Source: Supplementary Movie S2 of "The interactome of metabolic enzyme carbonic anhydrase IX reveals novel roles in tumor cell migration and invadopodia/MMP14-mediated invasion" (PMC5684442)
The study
The authors look for proteins near CAIX, a pH-regulating enzyme induced by low oxygen, in human breast cancer cells, and test what CAIX does in cell migration and invasion.

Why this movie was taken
It belongs to scratch-wound assays on MDA-MB-231 cells constitutively expressing CAIX fused to a biotin ligase (CAIX-BirA*), in normal oxygen, given vehicle (DMSO) or U-104, a small-molecule inhibitor of CAIX activity. Movies S1 and S2 are cited together and have no separate legends; this one is probably the U-104-treated well, but that is unsure and the dose is not given. A 96-pin tool made the wound in a monolayer; cells had 2 h of mitomycin C to block proliferation. Single panel, bright field, 10x objective, no fluorescent marker. Images every 2 h for 24 h (printed clock day 0, 0:00 to day 1, 0:00). Scale bar 300 µm; field 1.43 x 1.97 mm.

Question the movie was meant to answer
How do the cells at the wound edges behave over 24 h, and how much of the cell-free area, if any, becomes occupied under this condition?

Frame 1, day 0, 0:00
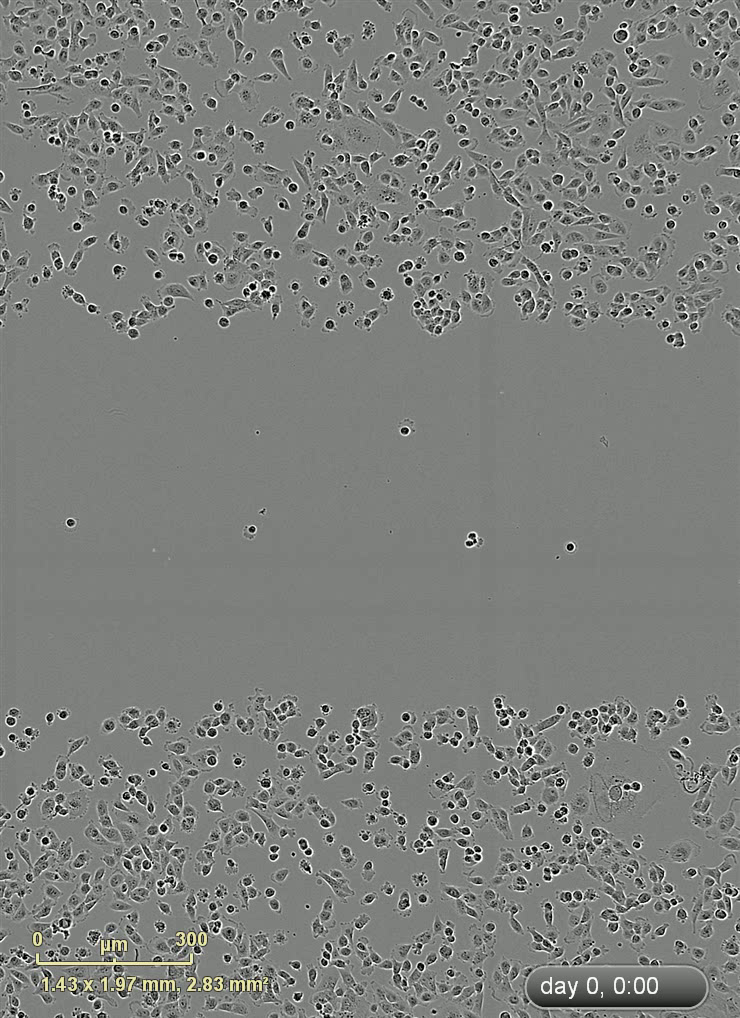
Two fronts of MDA-MB-231 cells face a freshly cleared strip about 0.7 mm wide. These mesenchymal-like breast cancer cells typically migrate as individuals or loose streams, each pushing out an actin-rich lamellipodium, gripping the substrate through integrins and retracting its rear. CAIX, normally induced by low oxygen, is made constitutively here as the BirA* fusion. Its extracellular domain converts CO2 and water into bicarbonate and protons; in other work, bicarbonate import keeps the cytoplasm alkaline while the pericellular space acidifies, which can favour protrusion, adhesion turnover and protease activity. U-104 blocks this catalysis, so the assay asks whether the cells still advance when it is inhibited, although the treatment of this well is not certain. Because mitomycin C limits division, filling should mainly report migration.

At this moment the cells have not yet invaded: both margins are fairly straight, and only a few isolated, mostly rounded cells lie in the gap, probably left behind or resettled after scratching. The population is loose rather than a sealed sheet, with bare substrate between cells. Many are round and refractile, probably weakly attached or stressed by handling, while others are spread or spindle-shaped. One very large, flat cell sits just behind the lower margin. Edge cells show no consistent orientation toward the gap.

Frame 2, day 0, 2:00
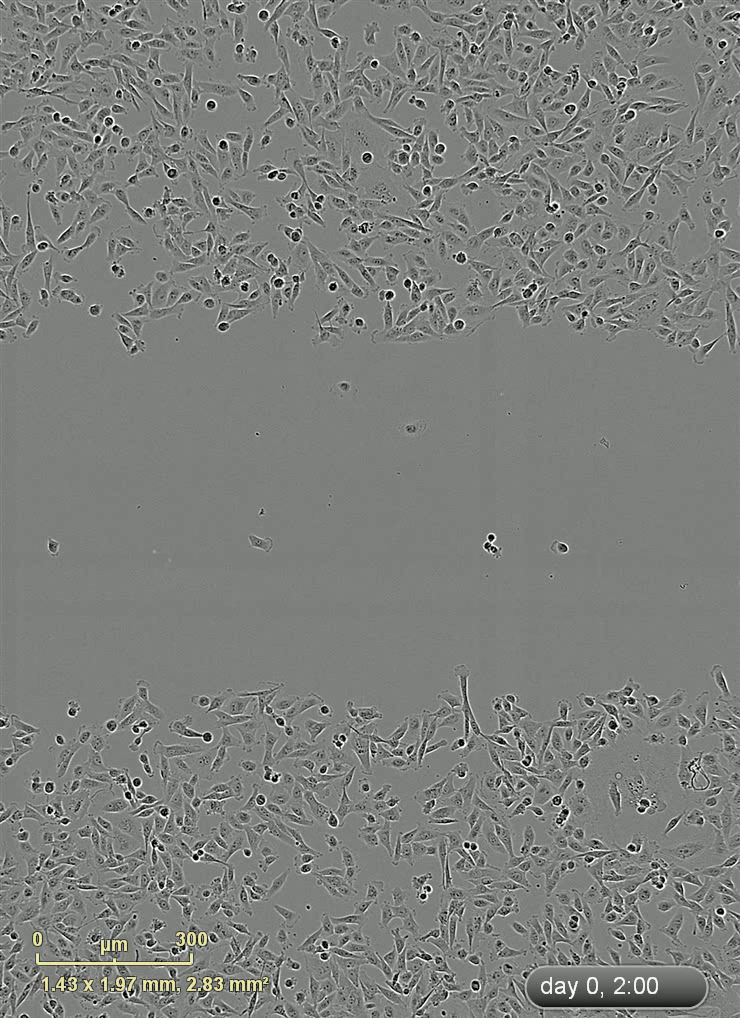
The cells are recovering from handling and re-attaching. Within 2 h most of the round, refractile cells have flattened into spindle or polygonal shapes, and the population covers more of the substrate. This supports the earlier guess that rounding was temporary handling stress. Integrins are probably re-forming adhesions while Rac- and Arp2/3-driven actin assembly pushes out lamellipodia. Most of the few stranded cells in the gap are flattening too, so spreading does not require neighbours.

Migration into the gap is only beginning. Both margins have moved in by a few tens of micrometres at most, much of which could be spreading alone. At the lower margin one very elongated cell reaches farther, with a fan-shaped lamellipodium at its tip and a thin body trailing back to the crowd, and other edge cells now point into the gap. If U-104 is present, it has not blocked spreading or early protrusion; without the paired well, partial slowing cannot be judged.

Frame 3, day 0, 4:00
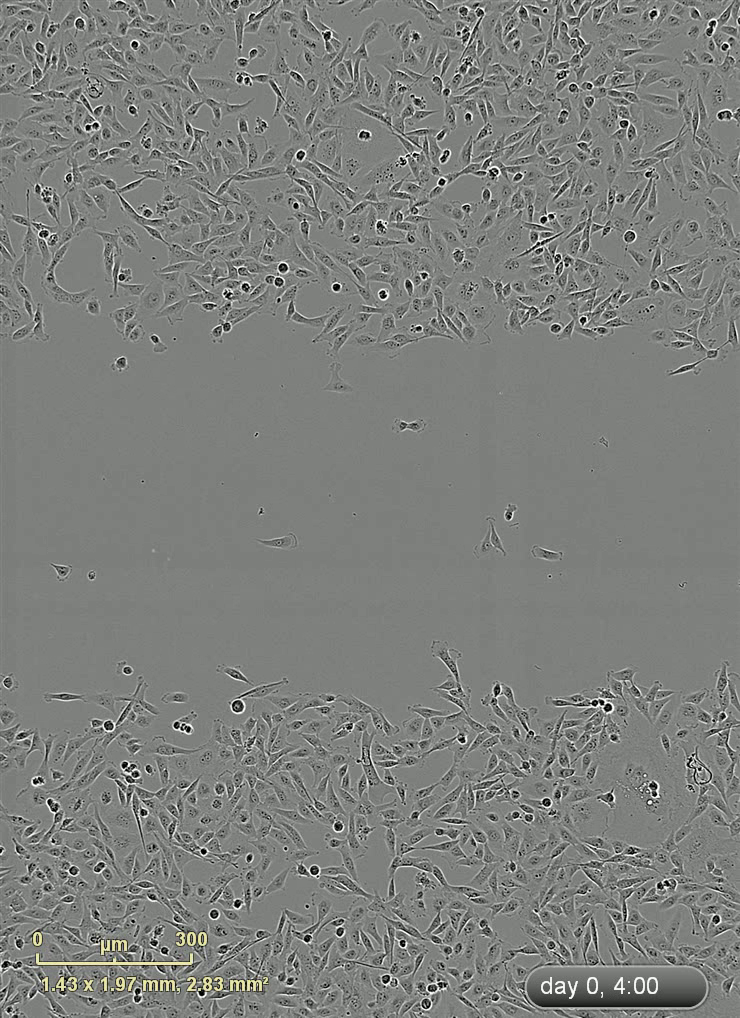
The cells have moved from re-attachment to polarised crawling, but they are exploring more than advancing together. The long cell at the lower margin has brought its body forward behind its broad leading edge, reaching about 50 µm farther into the gap. Nearby, a few cells have separated from the crowd, some lying parallel to the margin. The upper front has gained little, so most of the strip is still empty. Weak cell-cell cohesion probably lets individuals leave without pulling neighbours along.

Stranded cells polarise too: one now has a fan-shaped front and tapered rear, and the rounded cluster in the gap has partly spread, so neither contact nor a wound edge is needed.

Another stranded cell has become a dumbbell with two lobes, most likely in late cytokinesis. Mitomycin C crosslinks DNA, and cells that had already replicated could still divide, so division may contribute slightly to filling. If U-104 is present, it has not abolished polarity or motility.

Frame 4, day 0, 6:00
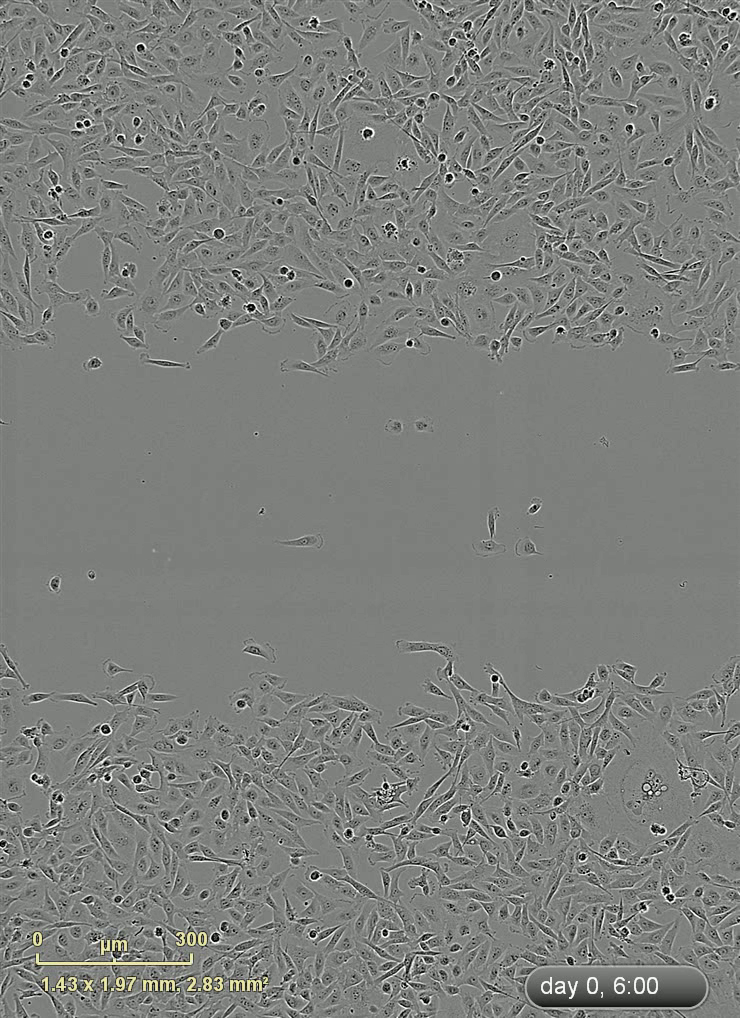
The cells are clearly motile, but their movement is poorly directed, so little of it becomes wound closure. The leading cell at the lower margin has swung about 90° and now lies parallel to the wound, its reach into the gap almost unchanged. This suggests its dominant lamellipodium was replaced by a lateral one, probably as Rac activity shifted. A detached cell near that margin, if it is the same one, has crawled roughly 60 to 70 µm, partly into the gap, while the fan-fronted stranded cell moved about 50 µm along it. Individual speeds near 25 to 35 µm/h thus coexist with only slight front advance. If U-104 is present, the crawling machinery still works.

The dumbbell cell has resolved into two separate cells, confirming cytokinesis and incomplete division block.

Vacuoles have enlarged in the giant flat cell, and a few cells within both populations now look blebbed and crumpled, probably stressed or dying; mitomycin C could contribute.

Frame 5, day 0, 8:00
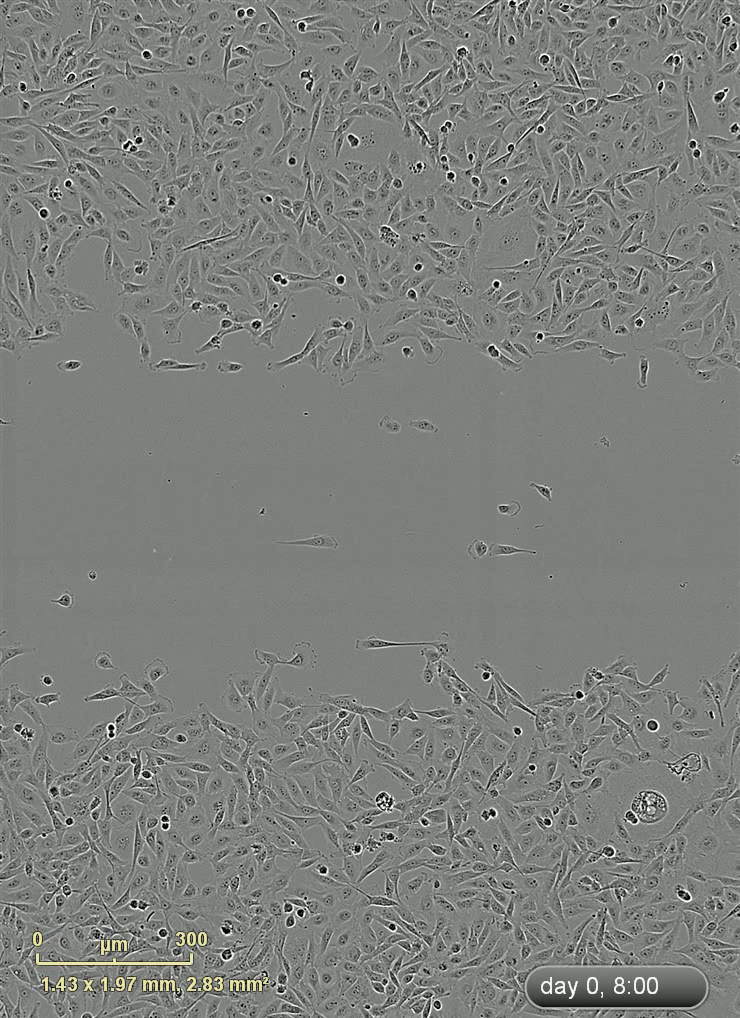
The cells still crawl well as individuals, but they convert little of that movement into closure. The leading cell at the lower margin has pushed its front about 80 µm along the wound, still parallel to the margin, while its rear stays near its neighbours at the end of a long, thin tail. Protrusion has outrun rear retraction, probably because adhesions at the tail have not released or because it remains attached to neighbours. Other edge cells make short, local advances, and both fronts gain only slightly. The two recent daughters have spread but barely moved apart.

The giant flat cell has rounded from roughly 140 µm across into a vacuole-filled body about 65 µm wide. It has lost most of its substrate adhesion, but rounding alone does not tell death from reversible detachment; mitotic rounding is less likely given the vacuoles. A crumpled cell in the same population also appears to have become a compact, vesicle-filled ball. Mitomycin C damage is plausible for both, but nothing here reports the cause, and an effect of U-104 is equally possible.

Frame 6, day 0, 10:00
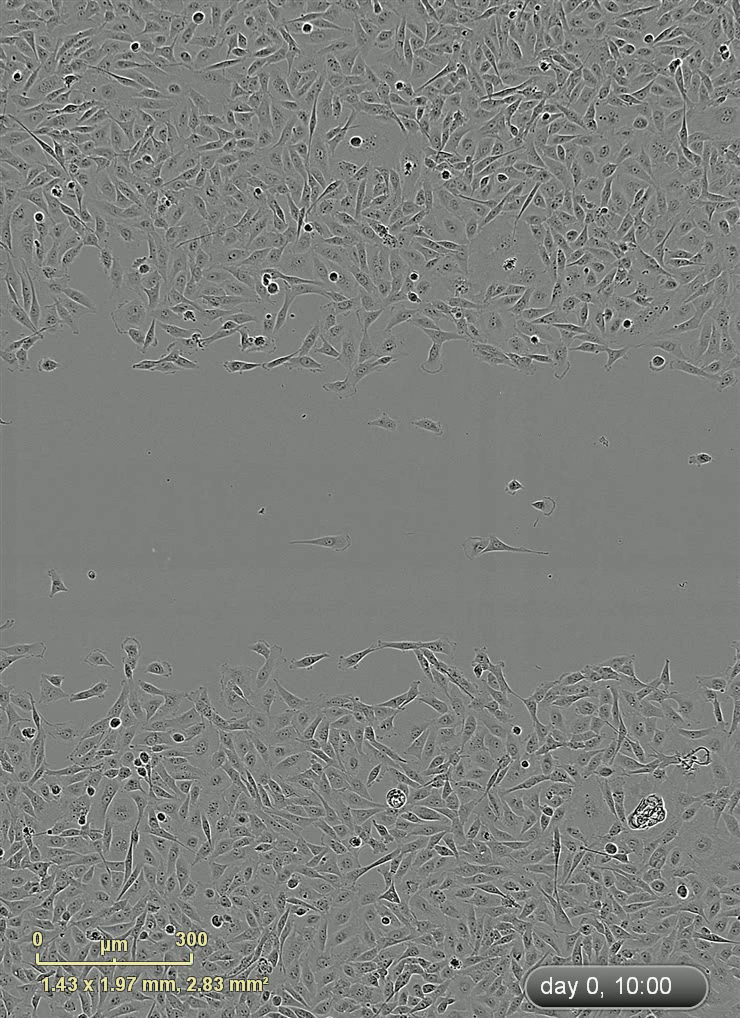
The population is still advancing far more slowly than its cells crawl, and one visible reason is that many edge cells lie along the wound rather than across it. At the lower margin, the long cell's thin tail is no longer distinct. Spindle cells now form a loose, end-to-end arc there, with another cell just beyond it, so the leader has probably pulled its body onward while neighbours followed, although identities are uncertain after 2 h. Contacts probably guide these cells sideways, but elsewhere on this margin an elongated cell now points into the gap. The remaining strip is roughly 0.57 mm wide, so each front has averaged about 8 µm/h so far, part of it from initial spreading.

Stranded cells differ in motility. Two small neighbours have probably passed each other, a fan-fronted one by about 70 µm and the other by about 60 µm the opposite way, while the larger fan-fronted cell seen earlier moved only about 20 µm and others hardly at all.

The vacuolated giant cell has become lobed and crumpled, which argues further against mitosis. It could be collapsing or starting to change its attachment; the movie does not say which, and other large cells stay flat.

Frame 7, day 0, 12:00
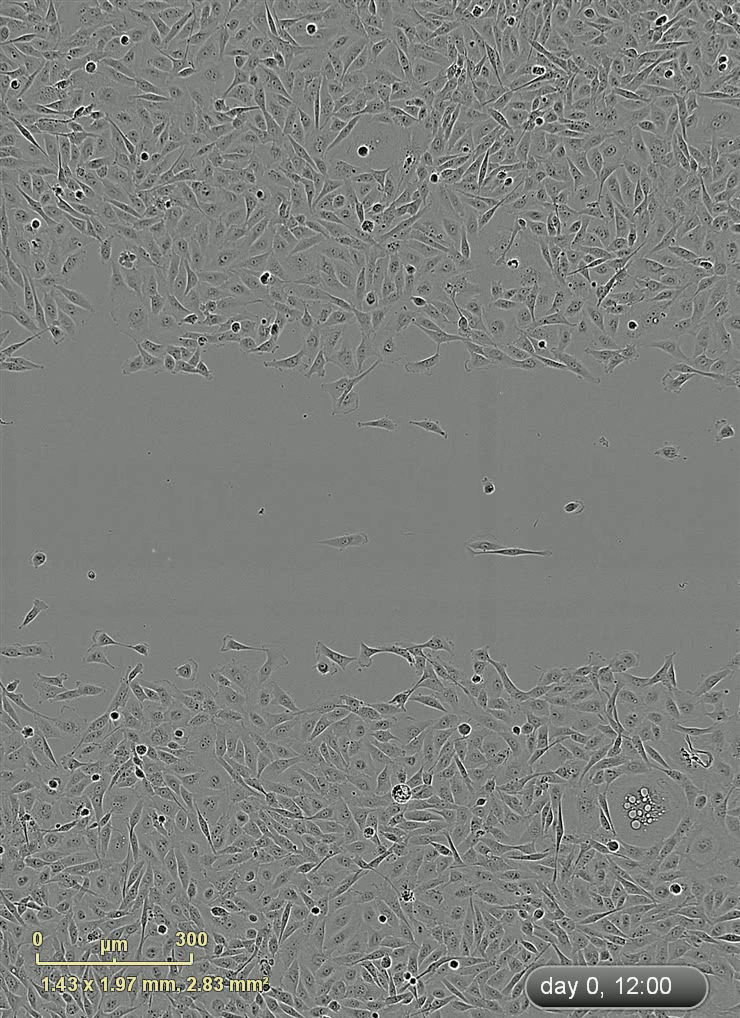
The giant cell in the lower population has re-spread, so its rounding was reversible, which argues against death. Its vacuole-filled body has become a thin disc roughly 160 µm across, with the vacuoles gathered centrally and neighbours curving around its rim. This fits renewed substrate adhesion, although osmotic swelling is not excluded. Mitotic rounding followed by failed division remains possible, but no mitotic figure or nuclear change is clear.

Wound closure remains slow: the strip is still about 0.55 mm wide. The long chain at the lower margin has reshaped rather than advanced; one cell now ends in a fan-shaped protrusion behind a thin, arched body, suggesting tension between its separate adhesions. At the upper margin, one cell has pushed a broad front about 30 µm farther while trailing a tail.

Stranded cells keep crawling: two nearby ones have probably moved about 60 µm each in opposite directions, each keeping its earlier heading, while others scarcely moved. Motility persists, and single cells can hold a course for hours, but without a shared direction.

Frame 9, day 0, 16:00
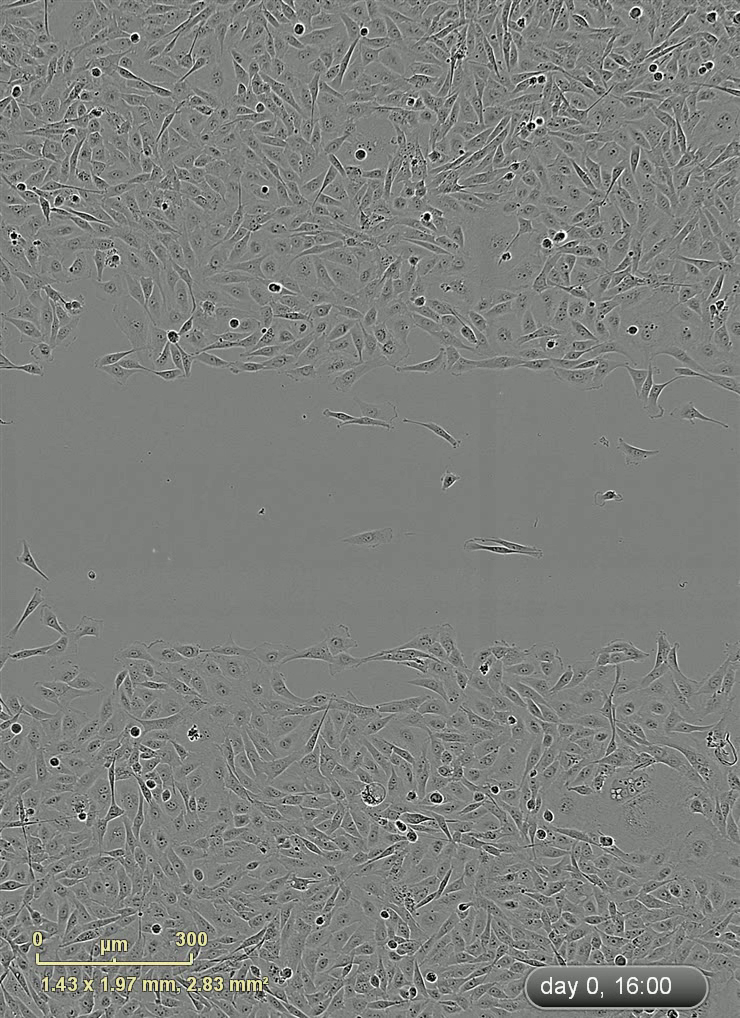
The fronts are smoothing and linking up more than they are advancing. The strip is still about 0.5 mm wide, so each side probably gained only 10 to 20 µm in 4 h. Much of the upper margin is now lined by elongated cells lying end to end along the wound. At the lower margin, the long chain has joined neighbouring edge cells and enclosed a bare pocket behind it. Contact guidance or weak tension through contacts could produce this alignment; an actin cable cannot be inferred here.

Two stranded cells have each crawled about 70 µm in opposite directions, while the close pair hardly moved. A formerly round one has spread into a spindle whose tail ends about 20 µm from an elongated neighbour near the lower front, without visible contact. Motility therefore remains intact but is not directed into closure.

The giant cell stays thin and spread, with smaller vacuoles displaced to one side, which favours re-adhesion over swelling. Its outer edge can no longer be told from other large, flat cells beside it, so its full width is uncertain.

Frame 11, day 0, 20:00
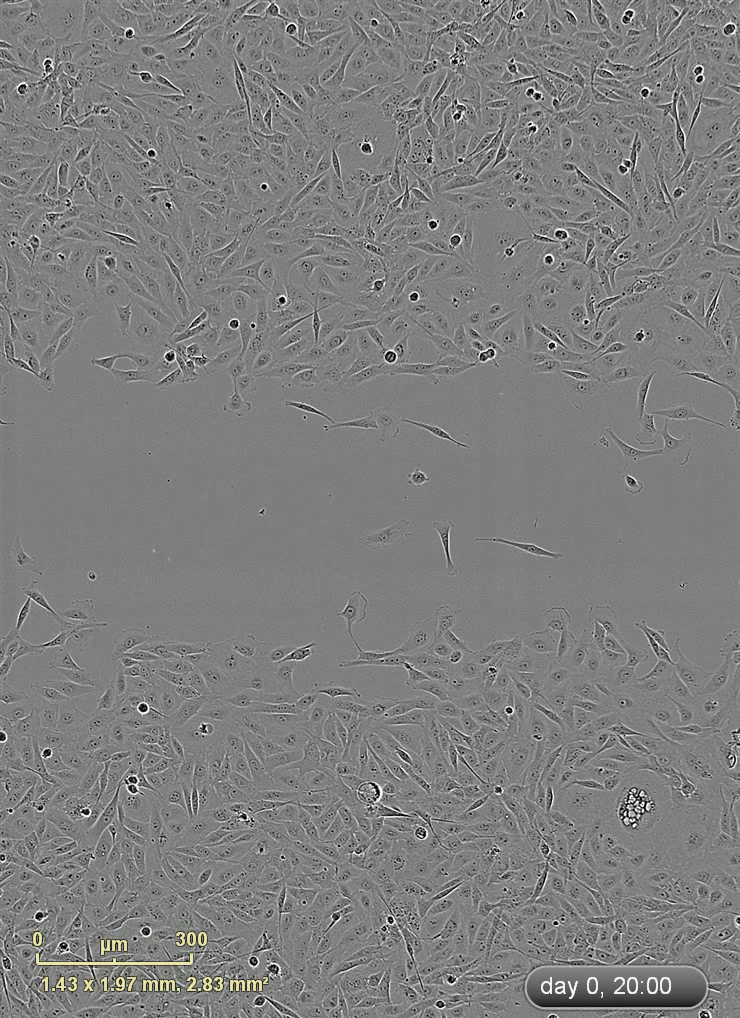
The lower front is shifting from lying along the wound to sending cells across it. One cell on the chain over the bare pocket pushed into the gap first; by 20:00 its fan-shaped lamellipodium has advanced about 65 µm and stands roughly 120 µm beyond the chain, with a thin tail still joined to it. The chain then parted beside it, opening the pocket to the wound. Its pull may have broken weak contacts, so this was not a durable cable. Other edge cells there spread broad lamellipodia about 40 to 70 µm forward, but the strip is still nearly 0.5 mm wide.

The close stranded pair separated: one crawled about 70 µm in the first 2 h, then slowed and turned across the gap, while its partner shifted about 40 µm the other way and stopped. Near the upper front, stranded cells are meeting edge cells, so contacts also shape the margin.

The giant cell's vacuoles have clustered and enlarged, probably by fusion or fluid uptake, and form a compact mass about 80 µm across over a thin, still spread margin.

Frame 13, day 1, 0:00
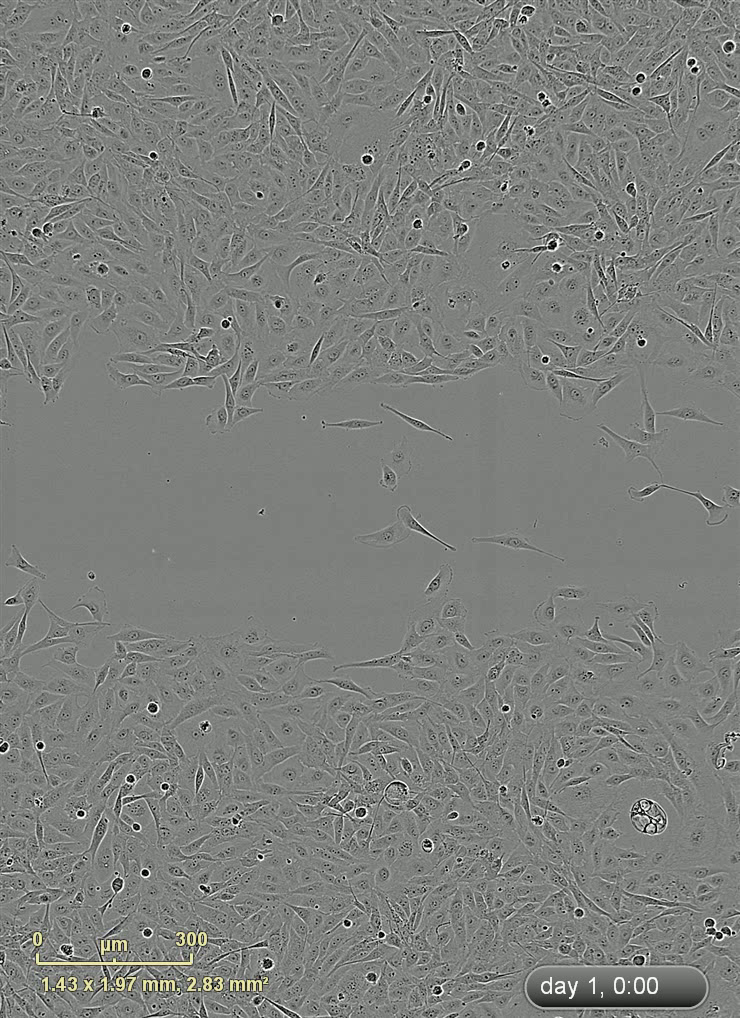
By 24 h the cells have left the wound open. About 0.46 mm of the original 0.73 mm remains, so a little over a third is occupied; each front averaged about 8 µm/h in the first 10 h but only about 4 µm/h after that. Motility has not failed: the lower leader released its tail and crawled about 100 µm by 22:00, obliquely into the gap, then travelled a similar distance along the margin, ending close to edge cells. Near the upper front, a cell probably left its cluster and moved about 140 µm across the gap, now joined by a thin process to another stranded cell. Weak cohesion and poor persistence probably let individuals scatter without drawing the population after them. At the lower margin, neighbours have spread into much of the opened pocket.

The giant cell has rounded a second time: by 22:00 it is a smooth-edged body about 70 by 85 µm, still compact at 24 h, with fewer, larger vacuoles, which favours fusion. As it re-spread after the first rounding, this need not be death; a thin skirt too flat to see is not excluded.

In companion Movie S1, probably the vehicle well, scattered cells bridge the gap by about 18:00 and roughly 90% is occupied at 24 h. Slow closure here therefore fits CAIX inhibition, but that well also began about 1.5 times denser, so density could contribute.

